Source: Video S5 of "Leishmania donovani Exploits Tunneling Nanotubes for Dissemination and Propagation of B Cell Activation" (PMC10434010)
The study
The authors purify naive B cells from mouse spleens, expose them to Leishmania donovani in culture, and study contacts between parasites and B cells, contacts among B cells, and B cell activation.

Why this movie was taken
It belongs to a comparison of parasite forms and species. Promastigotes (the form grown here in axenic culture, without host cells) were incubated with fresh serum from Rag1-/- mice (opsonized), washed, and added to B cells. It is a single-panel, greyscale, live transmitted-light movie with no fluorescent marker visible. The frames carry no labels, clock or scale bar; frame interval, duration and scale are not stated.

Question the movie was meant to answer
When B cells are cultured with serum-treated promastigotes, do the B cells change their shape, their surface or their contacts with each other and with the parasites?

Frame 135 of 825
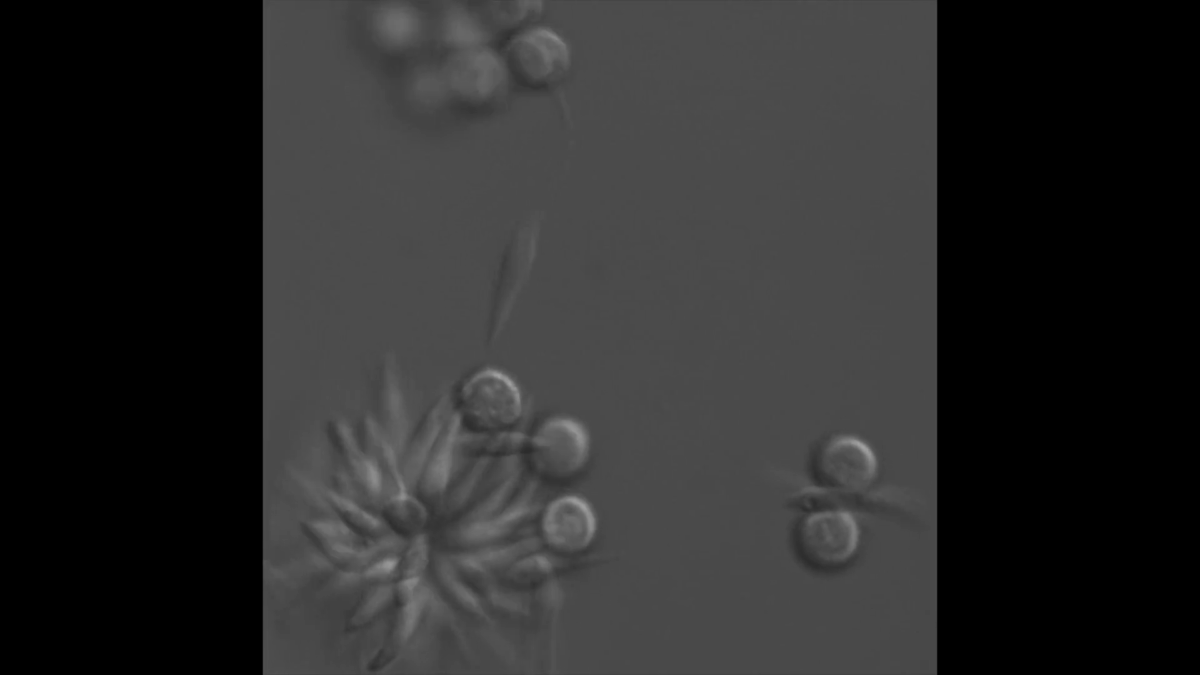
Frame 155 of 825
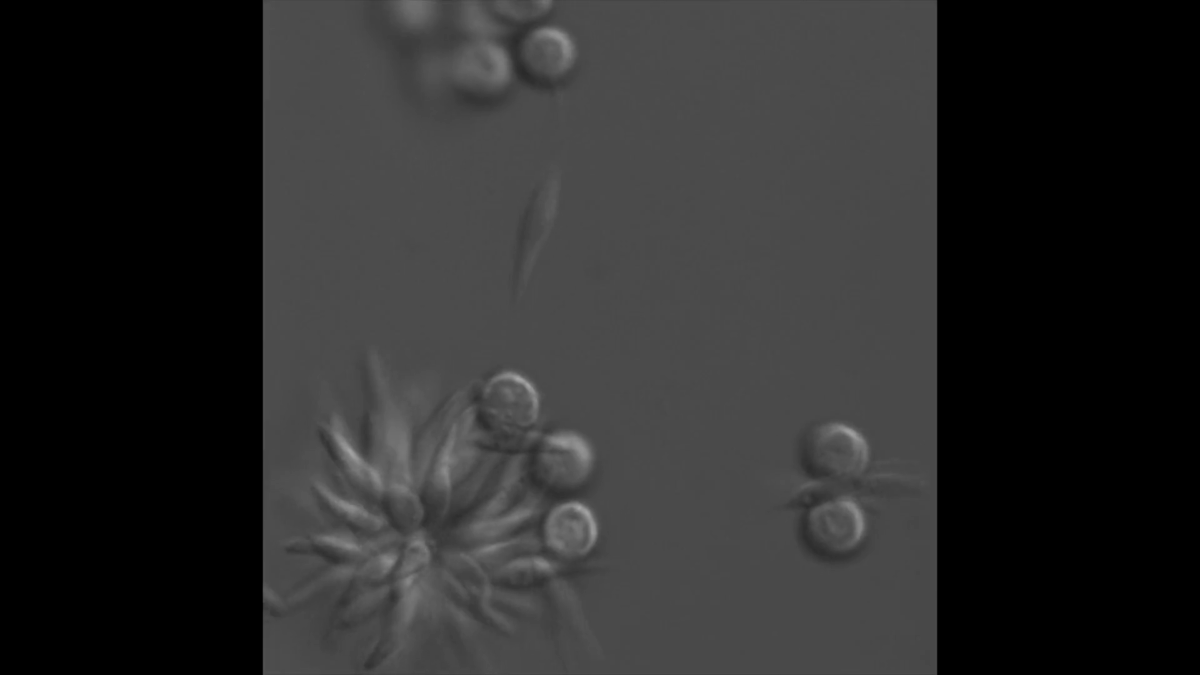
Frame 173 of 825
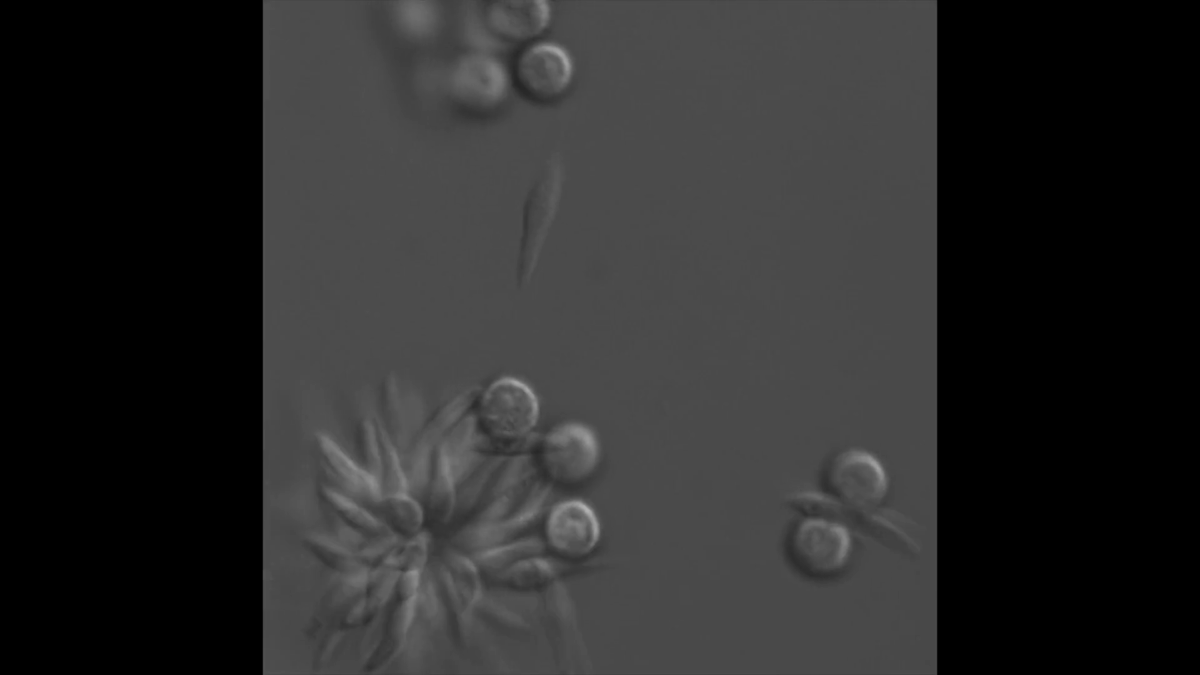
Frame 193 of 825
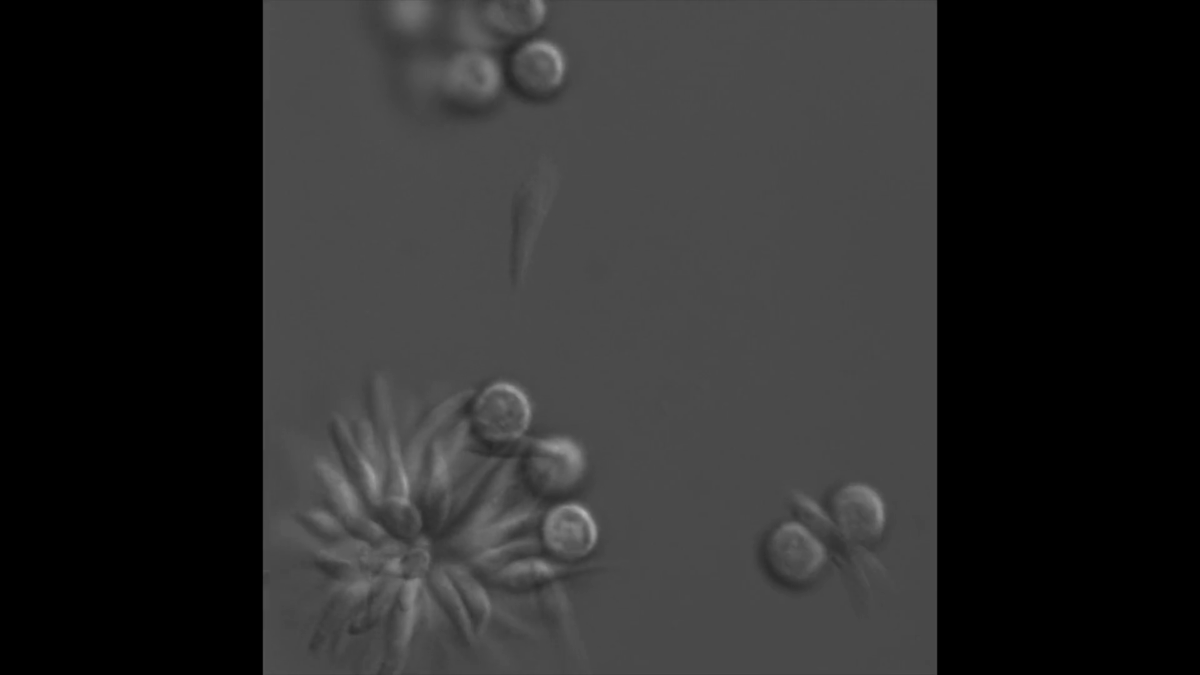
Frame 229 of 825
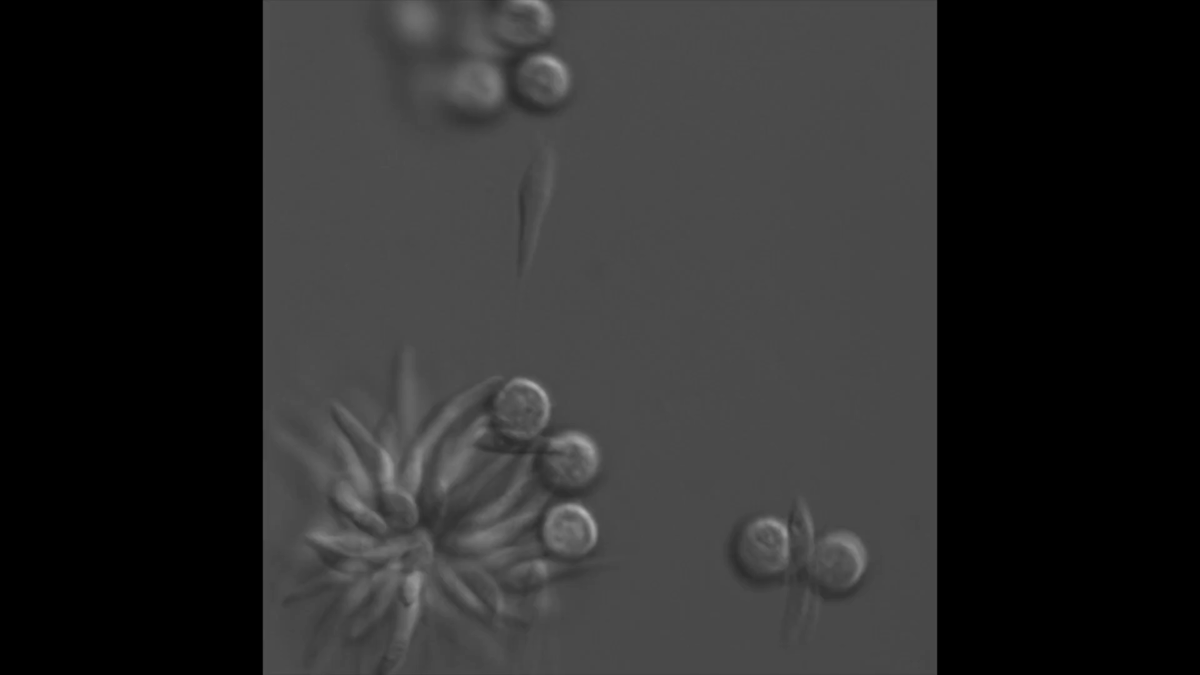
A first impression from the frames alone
A parasite hovers as if leashed for most of the movie, then joins the B cell cluster. Seen: a fine filament intermittently joins the parasite's cluster-facing end to one cluster cell. From about frame 155 to 752 the body stays within a short range of one place and keeps a similar orientation. It then advances and reaches the cluster by frames 776-789. Inference: the flagellum may be captured first, which stops net swimming, and the body follows much later. This would be a two-step contact that begins at the flagellar tip. It is also the clearest parasite-to-B-cell approach in the movie. The filament is not always visible, so an idling or substrate-held parasite remains possible.

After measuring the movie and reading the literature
One parasite apparently strung between two B cells
In one film, a single Leishmania parasite stays between two groups of B cells with a fine thread at its front and a fainter one at its tail, and it joins the front group soon after its tail swings away from the rear one.

This is one parasite in one movie, without markers, so what the threads are and whether they pull cannot be tested.

The first reader saw a promastigote hovering between a B cell cluster and a parasite rosette, with a filament to one cluster cell, and proposed that the flagellum is caught first and the body follows. The core is in the pixels. A filament leaves the broad, blurring end of the body and meets one cluster cell, most clearly at frames 135-141 and 267-285. The body stays near one place for hundreds of frames and joins the cluster at 777-785.

Three points change the story. Filament pieces are present from frame 1. The approach is stepwise, from a gap of about 135 px to about 35 px, with two runs up to the cell, at 143 and 221, each followed by fall-back; a B cell is about 56 px wide. And there is a second line at the tail, running to the rosette's top B cell, visible by eye at 223-261. In a test kept clear of the tail edge, the predicted position was the strongest of seven in 105 of 190 images, against 0 of 12 after the parasite left. That evidence is uneven: strong at 223-261 and 311-600, weak at 147-217, 263-305 and 601-749. An earlier averaged test failed its control.

Movement gives separate support. At 311-745 vertical steps follow the rear cell (r 0.36-0.45) but not the front cell or the rear cell's neighbour. At 147-289 the coupling is weak, and at 1-131 the parasite follows two rosette cells, which flow could also produce. The tail stayed within 14 degrees of the rear cell in every measured image before 750, then 23-35 degrees off in all six at 751-775, just before the final advance. That is one event. Because the rear line was already weak, I do not claim that it snapped then.

No second case appeared in sampled frames of four other movies. The paper uses this movie for protrusions among B cells and pictures amastigotes, not promastigotes, on such protrusions; Figs 1, 3 and 6 add nothing on this. Contact by flagellum, tail or both ends is already discussed for phagocytes.

I judge attachment at both ends more likely than a flagellum-only leash, at about even odds overall, and a new case of a known kind. Dual membrane labelling, with the tail thread cut, would decide it.

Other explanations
1. Flagellum-only capture (first reader). For: visible front filament, net approach. Against: no motion coupling to the front cell in any epoch, rear line present. A slack flagellum would also give no coupling. 0.25.
2. Front filament is a B cell protrusion, not flagellum. For: S1 shows long B cell protrusions and some filament pieces lie on the cell side. Against: it meets the blurring end and shortens with approach. 0.25 as identity; compatible with attachment at both ends.
3. Idling or substrate-held parasite. For: steady heading, return to one place. Against: runs of tens of pixels, steps that follow one cell. 0.08.
4. Flow or beating of the rosette moves it. For: at 1-131 it follows two rosette cells (y r 0.65 and 0.62, lag 4), and coupling without a link is possible. Against: at 311-745 it follows one rosette cell and not its neighbour. 0.12.
5. Rear line is compression ghost or trail. For: faint, blocky, beaten by neighbouring windows in 85 of 190 images. Against: 0/12 after departure, 10/12 when seen by eye. 0.2 for the line alone.

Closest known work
PMC10434010 (opened), nearest: same system. Same: L. donovani on thin processes linking B cells. Differs: amastigotes, fixed images, no flagellum or tail thread, no time course.
PMC12233823 (opened, passages): says earlier studies of Leishmania uptake by phagocytes disagree, flagellum may establish contact, or entry is posterior first, or by both ends. Same: either pole can make contact, including the flagellum. Differs: uptake by phagocytes, not one promastigote on two B cells. The primary papers were not opened.
PMC9024700 (opened, passages): review listing flagellar attachment to host membranes. Differs: no B cells, no sequence.
PMC8238501 (abstract opening only): Leishmania swimming and chemotaxis; no tether.
Left as new: one live example of a promastigote apparently attached to two B cells at opposite ends.

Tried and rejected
Measurements against or failing:
- Averaged profile of the rear gap: no line in 4 of 7 epochs before 750 (z below 0 at 147-217, 373-480, 481-600, 601-700), and the after-departure control scored as high as positives (z 5.2), perhaps because of the rear cell's spike.
- First ridge test: 46% of images above control at 263-305, 59% at 681-749; its best direction was at the search limit (-30 deg) at 147-217 and 311-371, so tail edge could contaminate it; its score at 751-775 (0.46) equalled 601-749. Replaced by the stricter window test of a check.
- Window test: left neighbour window ties with the predicted one at 147-217 and 601-680 (9 each) and at 263-305 (4 each).
- Motion at 147-289: rear-cell y r 0.30 (p 0.03) and 0.26 (p 0.15), x not significant; at 311-745 x lag 1 r 0.14 (p 0.11). Many correlations were tested without correction.
- At 291-305 the body stayed close to the cell for 5 images, so not every approach rebounds at once.
- No sharp maximum distance equal to a flagellar length.
Technical: segmentation lost the parasite in 215 of 413 frames, replaced by templates; checks gave no output, a check failed. Tracking is unreliable at 143 and after 777 (scores 0.3-0.53); those moments were read by eye. No scale or clock.

